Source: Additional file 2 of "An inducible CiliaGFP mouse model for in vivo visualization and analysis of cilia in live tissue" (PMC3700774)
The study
The authors engineer a mouse in which Cre recombinase switches on a cilia-targeted fusion protein, somatostatin receptor 3 joined to GFP (Sstr3::GFP), from the ROSA26 locus. They test whether it can be used to look at cilia in fixed, freshly removed and living tissues.

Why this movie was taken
It is a time-lapse test of the label in live brain tissue. It shows ependymal cells, which line the brain ventricles, from an EIIa Cre; CiliaGFP mouse; this Cre acts in a mosaic way, so not every cell need carry the label. The fresh brain was cut sagittally down the midline and placed cut surface down on cover glass in artificial cerebrospinal fluid at room temperature, without fixation or staining. Green is Sstr3::GFP, imaged by spinning disk confocal with a 60x objective. Single panel, 114 frames, no clock; the caption gives 11 frames per second for capture and display, but the main text says 15. Scale bar 20 µm.

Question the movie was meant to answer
Can individual ependymal cilia be seen in live tissue with this label, and what, if any, movement do they show over time?

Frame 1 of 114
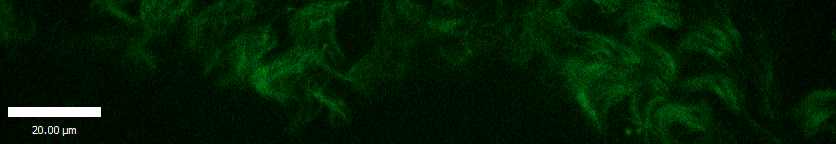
Ependymal cells line the brain ventricles, and each mature multiciliated cell carries a tuft of motile cilia on its apical surface. In healthy tissue, axonemal dyneins slide the microtubule doublets against one another, bending each cilium, and the coordinated tufts help move cerebrospinal fluid along the wall. Sstr3 is a receptor that neurons concentrate in their primary cilia; fused to GFP, it marks the ciliary membrane, so signal reports where labelled cilia lie rather than whether their motors are active. The experiment asks whether these cilia can be resolved in unfixed tissue and whether they still move at room temperature.

At this moment the labelled cilia stand in dense tufts, many bent into arcs roughly 10 to 15 µm long, with fine strands separable at some edges. Inside the tufts, neighbouring cilia merge into a haze, as expected from crowding and defocus, and possibly from beating during the exposure. The arcs do not all curve the same way, so tufts may be at different phases of a stroke or differently oriented or pressed against the glass. Dark gaps could be unlabelled cells in the mosaic, open lumen, or cilia outside the focal plane. Curvature alone cannot prove beating; the next frames must test that.

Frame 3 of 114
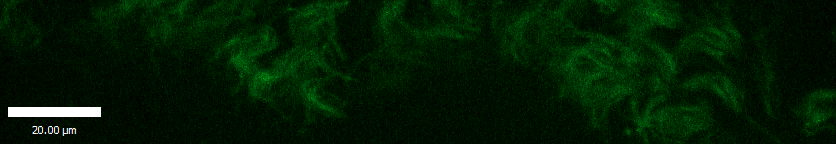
The cilia of some tufts are changing shape between frames while others hold their pose, which is the first direct evidence here of active beating. In the large tuft right of the dark gap, the compact bundle along its free edge is gone one frame later, replaced by a rounded haze, which then resolves into looping arcs. The tuft across the gap also re-forms into a new curved band. Several neighbouring arcs and small puncta barely move, so the whole tissue is not sliding. Dynein-driven bending is the likely cause, although passive drag from moving neighbours could contribute.

The quiet tufts may be stalled, pressed against the glass, or caught at a similar phase each time. Two intervals span only about 0.13–0.18 s, and ependymal cilia in other preparations often beat at around 10 Hz or more, so a full cycle could pass between frames. Neither beat frequency nor stroke direction can be read here.

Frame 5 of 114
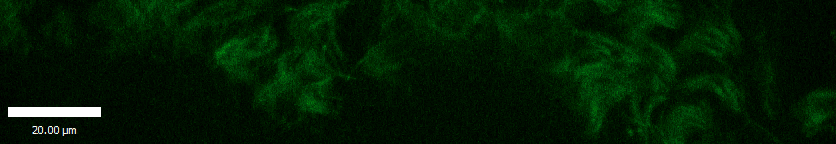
Neighbouring bundles of cilia are bending in different directions, so the ependymal tufts here are not sweeping as one sheet. In the left-hand group, two bundles that formed a nearly continuous zigzag pull apart over the two intervals: the upper bend shifts outward by about 4 µm, while the lower one slides away from its anchored bases toward the open lumen and loosens as a new bundle starts on its gap side. Rigid drift cannot produce that divergence, and a thin strand beside the group barely moves. They may belong to cells at different phases of the beat, or with differently oriented or glass-obstructed strokes.

In the large tuft across the gap, looping arcs blur and a tapered bundle projects from the free edge again, somewhat like the bundle lost earlier. This hints at a repeating stroke, but one recurrence with possible aliasing gives no frequency. Of the outer arcs beside it, the lowest changes from a flat oval to an upright loop, so its cilia are moving too. The arcs above it stay almost fixed, making stalling or obstruction more plausible there, though matching phases remain possible.

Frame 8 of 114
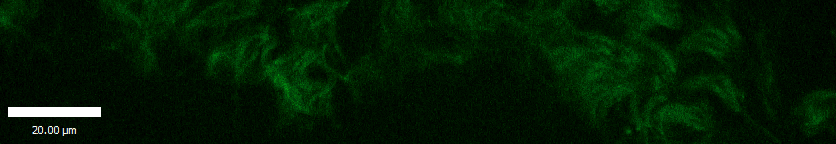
The ependymal cilia keep beating, but neighbouring tufts now change at visibly different apparent speeds. In the lower left-hand tuft, separate patches gather within one interval into an oblique bundle along the lumen-facing edge. The bundle then holds nearly the same angle for two more intervals, lengthening and shifting only slightly. Many cilia probably lie parallel here, bent in the same direction. The hold could be a slow part of the stroke or resistance from the glass, but a beat period close to the frame interval would also make fast cilia look slow.

The large tuft across the gap sharpens its tapered bundle, rounds into a loop, then disperses into haze. This strengthens the case for recurring bends, although the order differs from the first frames, so the cycle is still unresolved. The small fan beside the left group spreads, then fades, probably as its cilia swing out of focus. Among the outer arcs, the lowest rises from an upright loop into a broad arch, so it is beating. Those above it still barely move, favouring stalling or obstruction there.

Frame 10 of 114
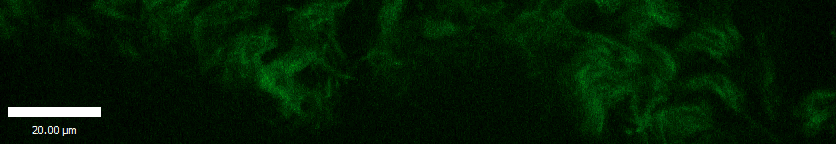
The beating of the ependymal cilia is becoming partly repetitive. In the large tuft across the gap, the haze tightens into a broad fan and then into a tapered bundle along the free edge, for at least the third time, with returns about four to five frames apart. That suggests many cilia bend together in a cycle. It gives only an apparent rate of about 2–4 Hz, because the frame rate is uncertain and a real beat several times faster could be sampled down to this.

The lower left tuft moves more gradually: both arms of its V-shaped bundle shift about 2–3 µm in the same direction over two intervals, while the dark space behind them widens. This slow creep weakens the idea of a held pose; it fits either a slow stroke or a beat nearly matched to sampling. Farther along, a hanging tuft becomes straight oblique strands within one interval, then fades, probably leaving focus. The lowest outer arc flattens again from its broad arch, completing much of a cycle of its own, while the arcs above it stay nearly fixed.

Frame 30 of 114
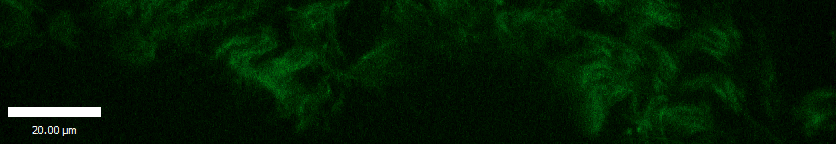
The ependymal cilia are still beating at about the same vigour 20 frames (roughly 1.3–1.8 s) later, and each group is now seen to keep its own rhythm. The lower left-hand tuft shows a full apparent cycle: its V-shaped bend shifts several micrometres outward and fades, a steep bundle gathers on the opposite side, and this moves the same way until the V returns after about ten frames. The earlier "hold" and "creep" were therefore probably parts of this cycle. The one-way drift could be bends travelling along cilia, a slow in-focus stroke with a faster or defocused return, or aliasing of a faster beat.

The adjacent fan hooks about every nine frames, the small fan on the gap side spreads about every six, and the large tuft across the gap regains its tapered bundle about every five. Apparent rates thus run from roughly 1.1–1.5 to 2.2–3 Hz. True rates could differ or be sampled differently. The lowest outer arc also beats, about every seven frames, so it is not stalled. The arcs above it show no rhythm over this longer span, so chance phase matching is less likely and obstruction or stalling fits better.

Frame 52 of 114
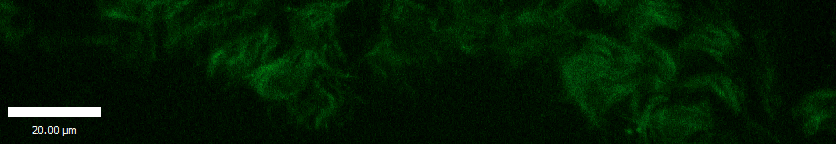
The ependymal cilia sustain their beat without visible change in vigour, so dynein-driven bending appears stable over these 22 frames (about 1.5–2 s). In the lower left-hand tuft, the apparent cycle takes about ten frames. A steep bundle gathers on the gap-facing side, folds into the V, and its bend moves roughly 5 µm away from the gap over about five intervals before opening into a broad loop.

The adjacent fan, farther from the gap, hooks about every nine frames, so the two groups do not stay in step. Its hook came about two frames after the V at the start of this interval and comes about one frame before it now. A wave passed from the first group to the second would keep a steady lag, so this slip favours independent beating. Within the V itself a bend may still travel along the cilia, though aliasing could alter its apparent speed or direction.

The large tuft across the gap still alternates between tapered and rounded forms about every five frames, twice as often as the V. It might be passing through similar shapes on both halves of one beat. The lowest outer arc keeps its seven-frame beat. The arcs above it stay in place, so the tissue remains anchored and those cilia are probably obstructed or stalled.

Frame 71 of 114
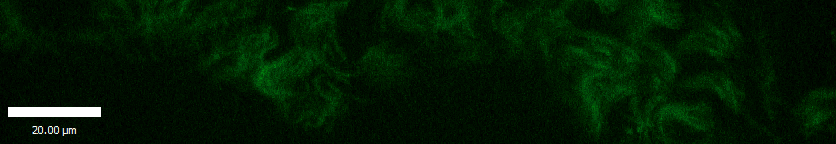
The ependymal cilia are in the same state as 19 frames (about 1.3–1.7 s) earlier. They are still beating, with no visible slowing, shedding of cilia or loss of Sstr3::GFP signal beyond slight dimming.

The lower left-hand tuft again repeats after about ten frames. A steep bundle gathers on its gap-facing side and folds into the V, whose bend moves about 4 µm away from the gap over four intervals. A hooked band is present in the adjacent fan as the new bundle forms, but the timing has moved on: the hook now precedes the V by about three frames, up from one. The fan is running slightly faster and gaining on its neighbour. In other ciliated tissues hydrodynamic coupling can lock neighbours into a metachronal wave; these two groups are not locked, perhaps because coupling is too weak or their own rates differ too much.

The large tuft across the gap keeps its five-frame rhythm, so the roughly twofold difference from the V is stable rather than momentary. The lowest outer arc beats on every seven frames. The arcs above it hold their curvature, consistent with obstruction or stalling.

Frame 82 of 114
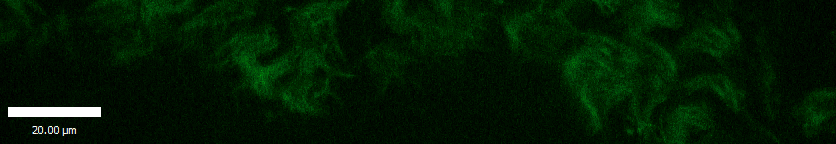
The ependymal cilia keep beating in the same steady state over these 11 frames (roughly 0.7–1 s), with no apparent loss of tufts or Sstr3::GFP signal, so the axonemal motors probably still have enough ATP in this excised tissue.

The lower left-hand tuft recovers its V after nine to ten frames. A new bundle near the gap bends and shifts roughly 5 µm away from it over five intervals. The compact hook in the adjacent fan belongs to that fan's own faster cycle; it now forms about four frames ahead of the V, so the two groups have slipped further apart in phase. The movement within each group could still be distorted by aliasing.

The large tuft across the gap tapers, rounds and tapers again about every five frames, keeping its shorter apparent rhythm. Faint cilia along the gap's tissue-side edge come and go, those nearest the left group about every three to four frames, so part of that region contains cilia moving through focus rather than only unlabelled cells. The lowest outer arc continues its seven-frame beat, while the arcs above it remain nearly fixed, still favouring obstruction or stalling.

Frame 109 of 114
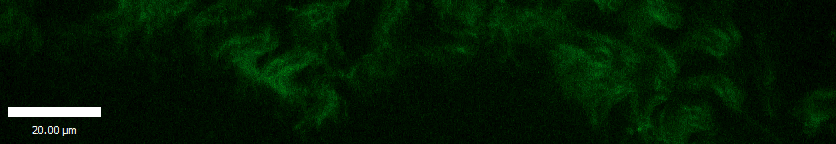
The ependymal cilia are still beating in the same state 27 frames (about 1.8–2.5 s) later. Tuft positions and vigour hold, so dynein-driven bending has been sustained over nearly the whole 7–10 s recording. Sstr3::GFP is about 15% dimmer, but still and moving cilia dim together and stay as sharp, which suggests bleaching or changing illumination rather than loss of label from beating cells.

The lower left-hand tuft takes about ten frames per apparent cycle. A new bundle gathers beside the gap and stays nearly in place for two or three frames before its bend moves several micrometres away. A hook in the adjacent fan is visible with the new bundle, roughly 15 µm from it, but it recurs about every nine frames. The two groups keep slipping in phase, so the hook is that fan's own beat rather than the V's bend handed on. This argues against a metachronal wave locking them together.

The large tuft across the gap tapers again about every five frames, keeping its shorter rhythm. The lowest outer arc beats every seven frames; the arcs above it remain nearly fixed, consistent with obstruction or stalling. Testing that and measuring true frequency would need faster imaging.

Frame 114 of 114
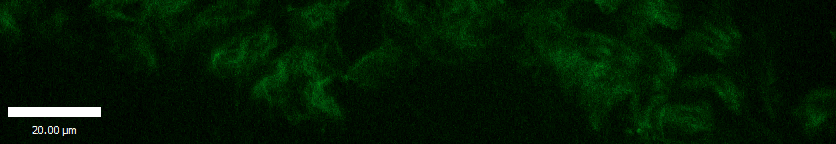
The ependymal cilia are still beating as the recording ends, with neighbouring groups each following their own cycle. In the lower left-hand tuft, the V-shaped bend moves about 3–4 µm away from the gap over four intervals, then opens into a loop as a new bundle gathers beside the gap. The adjacent fan meanwhile curls into its own hook and then fades. Hook and V are visible together for several frames, as expected if separate groups beat independently.

The large tuft goes from fan to tapered bundle and back to haze over five frames. Beside it, the lowest arc rises from an upright loop to a broad arch and flattens, one more turn of its seven-frame beat, while those above barely move.

Sstr3::GFP thus reveals sustained motility in live tissue, but resolves individual cilia mainly at tuft edges; true frequency and stroke direction remain unresolved.

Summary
Ependymal cells carry tufts of motile cilia, which axonemal dyneins bend to help move cerebrospinal fluid. Sstr3::GFP marks these cilia but does not report motor activity. By frame 3 some tufts were reshaping while neighbours held still, so whole-tissue drift cannot explain the motion. Beating continued to frame 114, about 7.5–10 s at 15 or 11 frames per second, with no clear slowing or loss of cilia. The label dipped by about a quarter near frame 20, partly recovered, and dipped again at the end. Still and moving cilia dimmed together and stayed sharp, so changing illumination or bleaching is likelier than loss of label from beating cells.

Each group kept its own steady rhythm. The left-hand V-shaped tuft repeated about every ten frames (apparent 1.1–1.5 Hz), the fan beside it every 8.8 (1.2–1.7 Hz), the lowest outer arc every seven (1.6–2.1 Hz), the small fan every six (1.8–2.5 Hz) and the large tuft every five (2.2–3 Hz). The V and its neighbouring fan slipped by more than a full cycle, so they were not phase-locked. The upper outer arcs showed no rhythm. Sparse sampling may still alias faster beating, so true frequency and stroke direction remain unknown.

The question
The movie answers the question partly. It clearly shows that the label reveals moving ependymal cilia in unfixed tissue: tufts reshape in frames 1–10, and bending repeats across the recording. Individual strands are separable mainly at tuft edges; elsewhere crowding, defocus and probably motion blur merge cilia into bundles. The movement is rhythmic bending, with different rhythms in neighbouring groups and some arcs fixed. Rates are only apparent, because the frame rate is uncertain and sampling is sparse. Without an inhibitor or fixed control, dynein as the driver is inferred from known biology, and the movie does not measure fluid flow.

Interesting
1. The beat may really be slow. Mouse ependymal cilia at room temperature averaged about 22 Hz in one study (PMC9178357) and 10.7 Hz in another (cited in PMC3555703). Sampling could fold such rates down, but each group's period stays within a few per cent, which would require a remarkably steady fast beat in every group. Slowing by glass contact, tissue condition or the membrane-packed fusion protein are guesses; the paper's companion movie shows mostly immotile sperm from CiliaGFP mice. Imaging unlabelled and labelled littermates at 150 frames per second or more would decide.

2. Neighbouring groups do not lock. The V and the fan lie about 15 µm apart, yet keep periods of about 10 and 8.8 frames, so their changing lag is not a metachronal wave. Their cells may have different intrinsic rates, or crowding against the glass may weaken hydrodynamic coupling. I am fairly sure of the pattern, not its origin. Fast imaging of tissue held off the glass would test this.

3. Several upper outer arcs stay fixed while the lowest, a few micrometres away, beats every seven frames throughout. Obstruction by glass is my favoured guess; damage or stalled motors are possible. Raising the tissue off the glass and re-imaging the same cilia, with a viability dye, would help distinguish these.

